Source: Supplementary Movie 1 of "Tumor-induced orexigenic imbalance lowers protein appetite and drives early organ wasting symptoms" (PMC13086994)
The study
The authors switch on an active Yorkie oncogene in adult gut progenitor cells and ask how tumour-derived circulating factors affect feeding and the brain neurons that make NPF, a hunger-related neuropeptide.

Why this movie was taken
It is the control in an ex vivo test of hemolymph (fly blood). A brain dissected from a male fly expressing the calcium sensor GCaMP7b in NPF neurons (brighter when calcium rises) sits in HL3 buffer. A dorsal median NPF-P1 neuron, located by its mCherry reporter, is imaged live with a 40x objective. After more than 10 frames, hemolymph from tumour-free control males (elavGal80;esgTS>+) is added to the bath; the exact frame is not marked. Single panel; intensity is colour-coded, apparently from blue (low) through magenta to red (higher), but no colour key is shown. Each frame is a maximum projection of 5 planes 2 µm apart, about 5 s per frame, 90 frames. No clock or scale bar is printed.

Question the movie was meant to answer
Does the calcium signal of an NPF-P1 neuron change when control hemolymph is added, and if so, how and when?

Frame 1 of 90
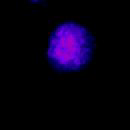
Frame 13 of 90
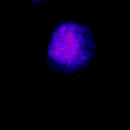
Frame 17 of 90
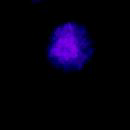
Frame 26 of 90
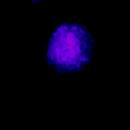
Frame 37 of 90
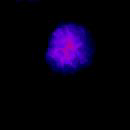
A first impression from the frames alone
The neuron's calcium signal falls fast and recovers slowly, around the likely time control hemolymph is added. Seen: after a nearly flat first minute, the displayed GCaMP7b signal drops by almost a quarter between frames 13 and 19, stays low to about frame 21, and regains baseline near frame 31. The strongest interior patch merges into the rest of the soma at frames 17-18 and reappears from about frame 23. Known: the sensor follows the balance of calcium entry and removal, and its brightness also depends on pH. Inference: the background predicts no dip with tumour-free blood. Normal hemolymph, or the act of adding it, may briefly withdraw tonic drive or recruit inhibition onto a hunger-related neuron, for example through a fast satiety-like signal such as sugar. If so, a fast suppressive step could be common to all hemolymphs, and tumour blood might differ by prolonging it. A focus shift or bath chemistry could give the same shape.

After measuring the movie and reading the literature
Hunger neuron dims briefly when blood is added
When blood from healthy flies is added to a fly brain in a dish, a hunger neuron's calcium-sensor signal drops by about a fifth within half a minute, returns in about another minute and then rises above its start; the paper itself plots this and calls it a post-inhibitory excitation, and the cause is untested.

What is missing comes first: no movie shows buffer added alone, mCherry is not in the files, and there is no pH or synaptic-block test. So the cause of this dip cannot be settled here.

The dip itself is real. In this one neuron the signal falls from 0.97 of baseline at frame 13 to 0.77 at frames 18-19, regains baseline at frames 32-33 and ends near 1.2, against baseline noise of 1.3%. Raw colour channels agree. Fixed, tracked, brightest-pixel and total-light measures all give a minimum of 0.76-0.78, with almost no clipped soma pixels. Core and rim fall together, so the interior patch has no history of its own. The reader also left out the overshoot.

Pattern, size and sharpness hold steady, with a sub-pixel jog at frames 12-15. Three companion movies are visibly disturbed around the addition, so handling does move these brains. A slow axial drift would escape my measures.

All six movies start to fall at frames 10-14. Both control bloods, and more slowly upd3 blood, are followed by a rise above baseline; ImpL2 returns to 0.92, and Yki and ImpL2+upd3 do not return.

The paper already reports this. It describes 'a post-inhibitory excitation response' and cites this movie. Fig. 2h marks the addition and plots the mean dip to about -0.29. By eye, 5 of 5 control neurons and 3 of 3 second-control neurons dip; about 7 of 8 end above baseline.

Why it dips is inference. The sample was hemolymph made up to about 100 µl in the same HL3 and added to 150 µl, so dilution should be minor. The paper's averages show a much smaller fast dip with Yki, upd3 or ImpL2 blood, which favours something in normal blood over pipetting. The movies do not back that contrast: at frames 15-20 this control sits at 0.80, against 0.68, 0.81, 0.83 and 0.82 in the four treated movies. I put a bath-borne cause at about 60% and mechanical disturbance at about 30%. The sugar-satiety idea rests on analogy with other cells. The suggestion that tumour blood prolongs the dip fits Movie 2, which appears to be the one outlier of five, and not the group mean.

Verdict: a genuine response at the time of addition, already plotted and named by the authors. Little is left as new beyond the image checks and the missing-control note.

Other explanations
(1) Focus or mechanical shift from adding 100 µl: about 30% as the main cause, some contribution likely. For: fall at addition in 6 of 6 movies; visible disturbance in 3 of 6 around that time (2 px jump in mef2 control at f12; lost frame 11 and correlation falling from 0.94 to about 0.8 in upd3; transient 2.7 px shift in ImpL2), with a 0.7 px jog here; plotted spikes at the arrow. A slow axial drift within a 5-plane projection could escape my measures. Against: smooth recovery over a minute and overshoot, with stable pattern, size and sharpness here. 
(2) pH or ionic effect of freeze-thawed hemolymph on sensor brightness without calcium: about 25%, inside the 60% and not separable. GCaMP pH sensitivity is established knowledge. The sample was made up with HL3 to about 100 µl, so plain dilution is small. 
(3) Fast nutrient/satiety inhibition: about 10%, inside the 60%. Analogy only: glucose activates other satiety neurons ex vivo. 
(4) Bleaching, display or splice artefact: about 3%; signal exceeds baseline later and raw channels agree. 
(5) Spontaneous change or continuation of the baseline slope: about 7% for this one event; unlikely given 8 of 8 plotted control neurons dip at the arrow.

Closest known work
Nearest: PMC13086994 (the source, opened): same cell type, this movie, the dip plotted for n=5 and again in a second control for n=3 and named 'post-inhibitory'. Left as new: nothing about the dip itself; only the checks that it is soma-wide and survives tracking, and the note that vehicle and ratio controls were not found. 
PMC8089096 (opened, keyword passages): ex vivo adult brain, D-glucose activates DTK satiety neurons upstream of insulin-producing cells; same assay type, different cells, excitation not inhibition, no whole hemolymph. 
PMC6076267 (opened, keyword passages): larval dorsomedial NPF neurons respond slowly to food odour via dopamine neurons; different stimulus and stage. 
PMC8139827 (abstract only, not opened): NPF neurons downstream of Janu-AstA neurons that inhibit feeding; a possible inhibitory input. 
Other searches gave no identified report of hemolymph dimming NPF neurons; title/abstract search only.

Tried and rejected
Rejected bleaching, splicing, look-up-table and clipping artefact. Rejected lateral motion as the cause here: tracked, ranked and total-light traces match the fixed mask. Rejected a separate interior-patch event. Gross defocus not found here; the same measures do catch disturbances in the mef2-control, upd3 and ImpL2 movies, but slow axial drift is not excluded. The hypothesis that treated movies dip less at f15-20 failed in the movies; it holds only in the paper's averages. First registration script crashed and was rewritten. A GCaMP/mCherry ratio could not be made because the movies hold no mCherry. The top-edge structure is too dim to serve as a second-object control.

